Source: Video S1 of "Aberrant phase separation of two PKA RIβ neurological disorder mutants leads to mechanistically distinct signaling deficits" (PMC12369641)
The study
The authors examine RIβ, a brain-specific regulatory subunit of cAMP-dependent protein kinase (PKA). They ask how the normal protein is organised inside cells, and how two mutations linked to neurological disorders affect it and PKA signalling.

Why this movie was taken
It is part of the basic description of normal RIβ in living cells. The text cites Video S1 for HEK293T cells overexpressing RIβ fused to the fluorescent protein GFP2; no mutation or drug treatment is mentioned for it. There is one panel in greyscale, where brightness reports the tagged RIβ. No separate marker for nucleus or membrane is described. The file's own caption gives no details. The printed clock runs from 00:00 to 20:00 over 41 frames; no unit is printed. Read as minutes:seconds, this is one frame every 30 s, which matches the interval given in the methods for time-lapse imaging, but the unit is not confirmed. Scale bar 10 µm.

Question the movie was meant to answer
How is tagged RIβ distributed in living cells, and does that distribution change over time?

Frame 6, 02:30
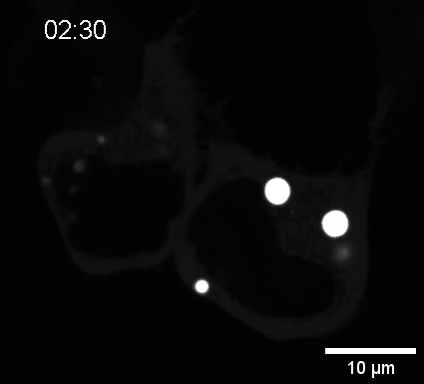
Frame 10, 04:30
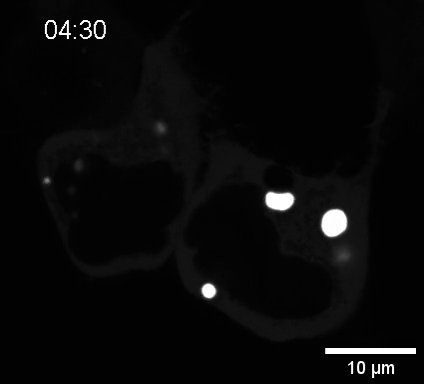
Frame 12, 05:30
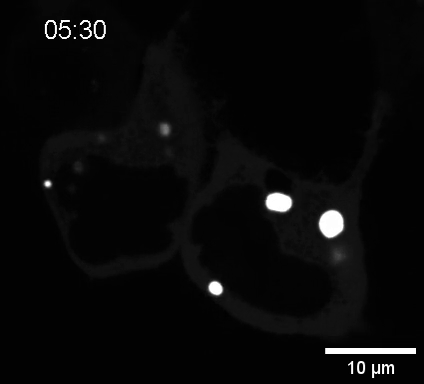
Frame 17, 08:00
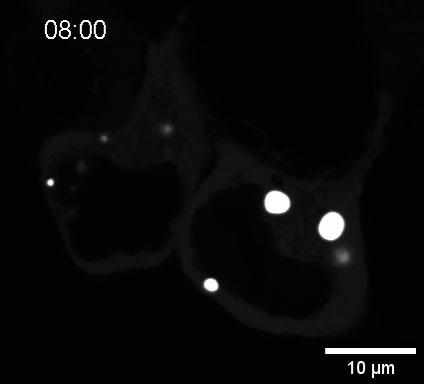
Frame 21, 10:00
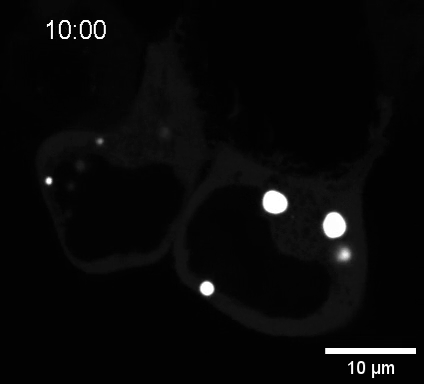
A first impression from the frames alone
The shared face of the RIβ body goes from concave to flat to convex, so the body may act as a pressure gauge inside the cell. Seen: at 04:30 the body is a shallow cup with its hollow facing a compartment of similar width. At 05:00 that face is almost flat, by 05:30 it bulges outward, and the body rounds as the compartment shrinks to 08:00. Established: a curved interface under tension marks a pressure difference, higher on the side it bulges from. Inference: the compartment first pushes harder than the body's surface tension can resist, the two roughly balance near 05:00, and the body then wins as the compartment loses fluid or tension. The compartment's membrane may also be wetted by RIβ, since no haze-filled gap can be resolved between them. Condensate-organelle mechanics of this kind could be read from shape alone, which goes beyond simple softness. A soft elastic body or a flexible vesicle could show the same sequence.

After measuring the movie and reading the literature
Fluid pocket dents a protein droplet, then shrinks
In one cell, a dark pocket at the cell edge suddenly dents a large droplet of the PKA subunit RIβ, whose face turns from hollow to bulging as a lid appears on the pocket and it shrinks, but the images cannot be read as a pressure measurement.

This is one event, on one body, in one cell, with no membrane, actin or fluid marker and no z-stack. What follows separates what is seen from what is not tested.

Seen: between 04:00 and 04:30 a pocket as dark as the medium appears at the right cell's ruffling margin, directly over a large round RIβ body. The body flattens at once: axis ratio 0.93, then 0.62 and 0.56. Its upper face changes from bulging (-0.92 per µm) to slightly hollow (+0.32, then +0.21), bulges again at 05:30 (-0.52) and reaches -0.71 by 08:00. The sign is the same at four brightness thresholds. A search in all directions found a hollow face in 2 of 38 frames for this body, both facing the pocket, and in 0 of 38 for its neighbour. The first reader saw a real sequence.

Two parts of the description fail. First, the surfaces are not in resolved contact when the face is hollow. In frames 10 and 11 brightness falls off from the body as it does into cytoplasm for about 3-5 pixels, then drops to background; the gap is about 0.6 µm, against 0.36-0.40 µm in frames 12-14. A tilted face could mimic this. Second, no lid on the pocket is detectable in frames 10 and 11 (barrier 3-4 grey levels, that is, background); from frame 12 it reads 9-11. A bare-membrane or out-of-plane lid would be missed, and my attempted positive control in a check was misplaced.

If the pocket is open, its fluid is at outside pressure, and a static droplet should not be hollow towards it unless something else pushes. That is inference. Rounding is also slow: two joining bodies are still elongated in the last frame, so the images may show relaxation and not successive balances. Nearly flat faces also recur beside a small cleft or with no pocket at all.

I favour a macropinosome-like pocket that dents a soft, liquid-like body, seals and shrinks (about 0.6). A static pressure gauge is about 0.12; against my view, the specificity of the hollow to the pocket fits it equally well.

The source paper calls the assemblies spherical and dynamic; the passages, Figs 1-5 and the Fig. S1 page show no such dent. That face curvature reports pressure difference is already set out for droplets on vesicles. Droplet-vacuole shaping is known in plant cells, and shrinkage over minutes in macrophage macropinosomes. What is left is a single unmarked example in a living cell.

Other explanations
1. Static pressure gauge, as proposed: about 0.12. For: curvature sign reverses, the hollow is specific to the pocket (2 of 38 frames against 0 of 38 in the neighbour), and theory links sign to pressure difference. Against: haze separates the faces when the face is hollow; no lid is detectable then; interface tension is unknown; rounding is slow. The pocket grows from 7.22 to 7.99 µm² while the hollow becomes shallower; this alone is not decisive, since a larger pocket can have lower pressure. Nearly flat faces recur with little or no pocket: this body in frames 20, 27 and 33-38, mostly beside a small dark cleft, and the neighbour in frame 18 (-0.15) with cytoplasm outside.

2. Soft elastic or gel-like body springing back: about 0.1. For: near-original outline returns. Against: two bodies join and begin to round at the end; the paper reports FRAP mobile fraction 0.46-0.75, though FRAP does not measure viscosity.

3. Closed vacuole with an unresolved thin lid that pushes the body and then loses fluid, without gauge-like balance: about 0.12. Not excluded for frames 10-11.

4. Tilt or movement out of plane as sole cause: about 0.05. It probably contributes and could mimic the haze band.

5. Saturation, drift or encoding artefact: under 0.02.

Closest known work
Nearest, PMC9965763 (review of condensate droplets on membranes; passages opened): the membrane segment between droplet and vesicle curves one way or the other according to which pressure is higher, a flat segment means equal pressure, and osmotic deflation or inflation changes it. Same: the geometry and the proposed reading. Differs: vesicle systems and theory, adhering droplets, equilibrium.
PMC10203268 (condensates wetting giant vesicles; opened): contact angles and tensions read from shape at equilibrium. Differs: in vitro, true contact, membrane label.
PMC8433588 (droplets wetting the plant vacuole membrane in living cells; opened): mutual shaping. Differs: droplets inside the vacuole, no transient dent.
PMC10622550 (double-emulsion droplets as pressure sensors in zebrafish cells; opened). Differs: calibrated injected sensors, volume readout.
PMC9203271 (macropinosome shrinkage; opened): macrophage macropinosomes shrink to about 20% of volume between 5 and 15 min. Differs: no condensate, other cell type.
PMC12289088 (RIα condensates in β cells; opened): coalescing puncta and larger gel-like ones; passages returned describe no dent.
Abstract only: PMC8355319 (macropinosome sealing), PMC11525194 and PMC10686833 (condensates acting on endosomal membranes).
Left as new: one unmarked example, in a living HEK293T cell, of a transient pocket denting a PKA condensate.

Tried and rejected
Saturation as the cause of the hollow: rejected, same sign at four isophotes.
Chance hollowing of bodies: rejected, 2 of 38 frames here, both at the pocket, and 0 of 38 in the neighbour.
Drift, repeated frames or focus jump: rejected for the left cell.
Simple threshold segmentation of the compartment: failed in frames 10-11 because it ran into the outside, which led to the barrier test.
Slab-thickness fit: rough for frames 10-11, poor in frames 15-18.
Positive control for the lid test: boxes misplaced in a check, no information.
Correlation of shape with compartment size: not pursued, since both recover over similar minutes and it cannot separate force balance from slow relaxation.
Contact angles: not measured, because contact is not established and the body is saturated.

